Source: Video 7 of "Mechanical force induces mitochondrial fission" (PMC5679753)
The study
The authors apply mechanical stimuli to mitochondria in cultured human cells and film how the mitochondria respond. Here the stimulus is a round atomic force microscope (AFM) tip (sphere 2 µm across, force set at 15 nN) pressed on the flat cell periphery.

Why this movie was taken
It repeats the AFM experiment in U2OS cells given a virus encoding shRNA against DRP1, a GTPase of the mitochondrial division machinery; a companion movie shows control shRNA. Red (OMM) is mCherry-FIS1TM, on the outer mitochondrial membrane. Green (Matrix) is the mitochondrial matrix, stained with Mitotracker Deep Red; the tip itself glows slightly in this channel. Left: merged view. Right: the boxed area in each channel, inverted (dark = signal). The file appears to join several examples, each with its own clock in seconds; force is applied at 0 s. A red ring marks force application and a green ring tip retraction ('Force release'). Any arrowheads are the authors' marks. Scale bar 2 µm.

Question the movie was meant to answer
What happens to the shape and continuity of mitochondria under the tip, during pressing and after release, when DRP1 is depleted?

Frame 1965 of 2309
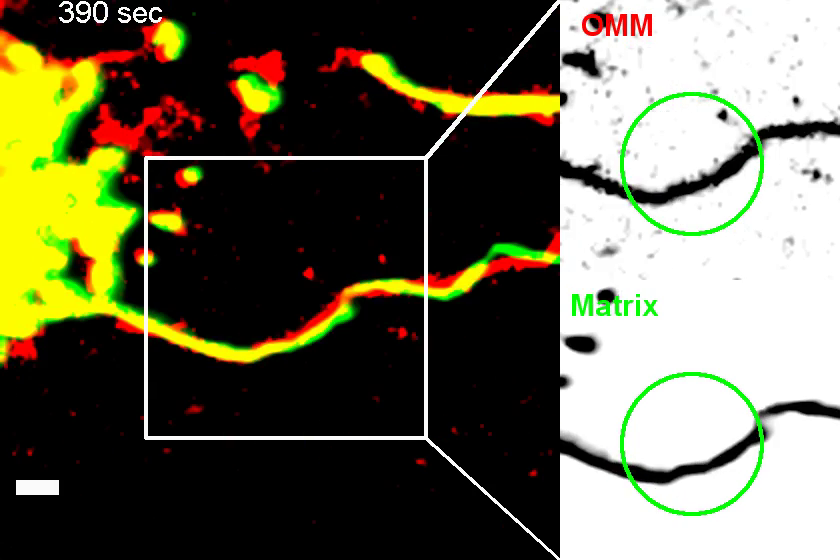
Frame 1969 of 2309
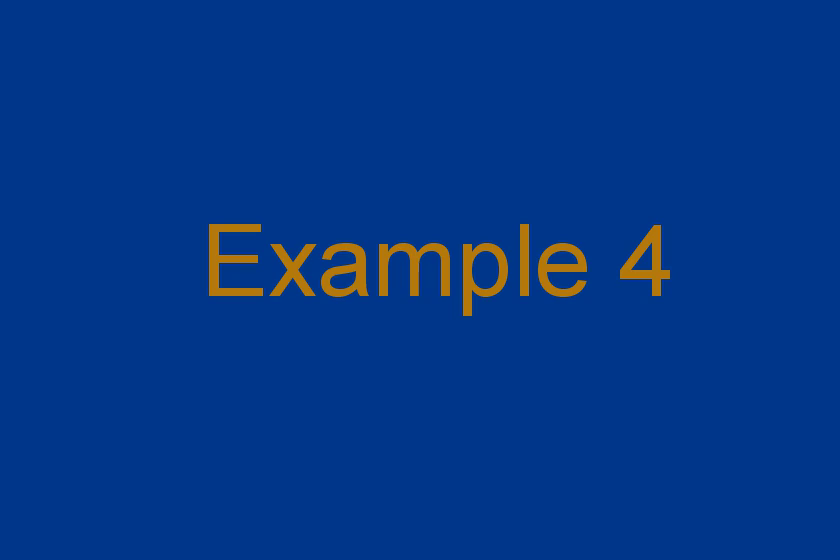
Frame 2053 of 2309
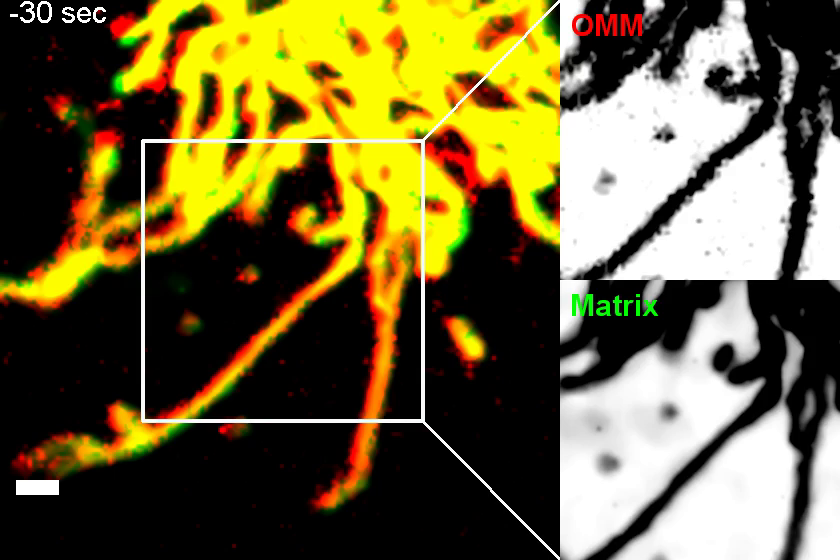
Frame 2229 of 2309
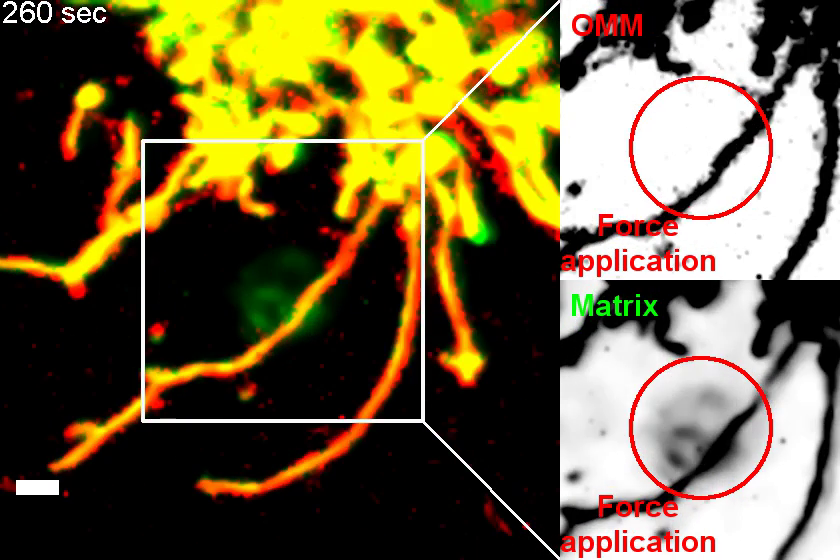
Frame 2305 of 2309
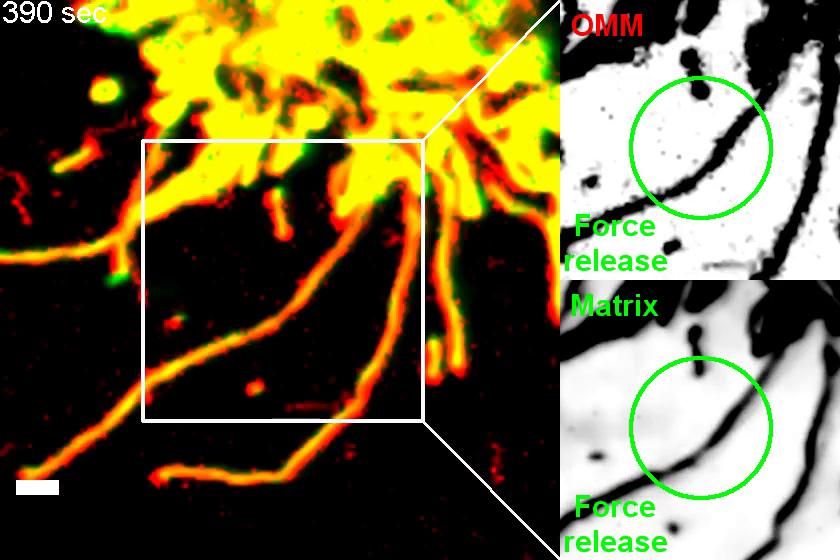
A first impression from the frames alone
A short free mitochondrion gathers its matrix at one end, then appears to separate into a bulb and a thin rod. Frames: the rod is fairly even at 90-160 s. By 240-310 s it has a matrix-rich round head and a thinner tail with weaker matrix relative to FIS1TM. At 390 s the head is a round body and a slender rod lies apart from it. The notes date the parting to 370-380 s. Inference: matrix segregation into a bulb comes before asymmetric separation at the bulb neck, as with the Example 3 bulb. This could be a common route by which DRP1-poor mitochondria part. The slender rod could also be a different mitochondrion that moved in.

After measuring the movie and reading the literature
Mitochondrion takes bulb-and-tail shape, then parts unequally
In one event in one cell given shRNA against the division protein DRP1, a bright mitochondrial rod and a small dim one became a single object, took on a round head and thin tail, and then separated into two unequal pieces; whether their membranes truly fused and were cut was not tested.

The decisive tests could not be run: no photoactivated matrix marker, inner-membrane label, z-stack or DRP1 measure exists for this cell. What follows rests on one event, in 1 of 4 examples of the movie and in 0 of 4 other movies as sampled.

The first reader saw a short mitochondrion, away from the AFM tip, become a bulb with a thin tail and come apart. The shape and the parting are there. I followed every 10 s time point. From 240 s the body has a head about 1.3 um wide and a tail of about 0.65 um. The matrix breaks at 370 s, the outer membrane at 380 s, and by 390 s the tail has moved 1.2 um while the head stays put. The slender rod is the tail, not a newcomer.

The gathering of matrix is not confirmed. The head is clipped, its clipped area falls, and the tail's share of matrix, lower from 240 to 360 s, is back at its earlier level at parting. The body also tapers already by 120 s. A thin tube holds less matrix per membrane area in any case.

The first reader also missed the history. Until 70 s there are two bodies: a bright rod and a dim dot at its lower left. They become one object at 80 s, and the tail appears where the dot was. The dot held 15-20 thousand units of matrix signal; the departing tail holds 79-97 thousand, while the bright partner falls from 235-256 to 153-161 thousand and shortens from 64 to 38 px. A reference differs by only about 6 % between those times. This favours matrix passing into the thin part, by transient fusion and then unequal separation (about 55 %). Against it: the dot was brightening before contact, so it may have been out of focus; scatter is about 20 %; and summed outer-membrane signal rises rather than staying constant. Simple division or mere contact stay possible.

A route shared with Example 3 is not supported, since that bulb leaves a bright tube. Sampled frames of Videos 3, 6, 8 and 18 gave no repeat.

The paper reports 10 fissions in 41 attempts in DRP1-deficient cells and one DRP1-independent fission elsewhere; Figure 2, its supplement and the passages read do not show this event. The nearest paper opened describes tail-autotomy fission, reduced but not abolished by DRP1 knockdown; fusion followed by fission is also known. Only their combination in one DRP1-depleted cell is left as new. Its cause is untested.

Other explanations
1) Simple division of one mitochondrion, as first read: the rod grew a tail and shed it; the dot was only a neighbour lost from view (about 22 %). For: most tail matrix seems to come from the rod. Against: the dot stops being separate at 80 s exactly where the tail arises.
2) Two mitochondria only touching throughout (about 15 %). For: two bodies at start and end; the dot brightened as it approached, so its content may be underestimated. Against: it needs a 4-6-fold underestimate plus a coincident shortening of the rod from 64 to 38 px and a loss of about 80k.
3) A thin bridge below detection, or out of focus, at 380-390 s (about 6 %). For: OMM-continuous matrix-free sections occur in DRP1-depleted cells with high MFF in this paper. Against: red gap reaches zero and the parts move apart.
4) Artefact of splice, gain or channel delay (about 2 %). No cuts inside the example; reference stable at the compared times. Channel delay makes the one-frame matrix-before-OMM order unsafe.

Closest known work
Nearest, PMC10998583 (passages opened): 'tail-autotomy fission'. A thin tail leaves a bulkier body and disconnects at the junction or along the tube; 6-14 % of natural fissions; DRP1 knockdown lowers force-triggered fission (8.7 versus 46.2 x10^-3 per min per um2) without abolishing it. Same: bulky body, thin tail, break at the junction, residual events with less DRP1. Differs: here the tail follows joining with a second body and persists about 130 s. What is left as new is only that combination, in one event.
PMC3359327 (passages opened): fusion-then-fission pairs, 'kiss and run', in HeLa and MEF cells. Same sequence; no head-tail asymmetry or DRP1 depletion in the passages read.
PMC3981180 (passages opened): contiguous mitochondria can couple without matrix protein exchange, more so with DRP1 invalidated; a caution against inferring fusion from contact.
PMC5472732 (search abstract only): spontaneous inner-compartment constriction associated with later division, potentiated by DRP1 inhibition.
PMC13627768 (search abstract only): pearling, with no established sequence to scission.

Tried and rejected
Slender rod arriving from elsewhere: rejected by tracking. Splicing: rejected. Gain change: not enough to explain the difference at the compared times. Matrix accumulation in the head: not measurable (clipped), and clipped area falls. Lasting segregation: tail share returns to 0.33-0.37 at parting. A route shared with Example 3: not supported. Axial profiles failed at 100 and 270 s where a neighbour joined the mask; those rows were ignored. Video 3 blob-and-link bodies whose links fade and return at about 1120-1280 s, at the bacterium and with matrix label only, were not counted.

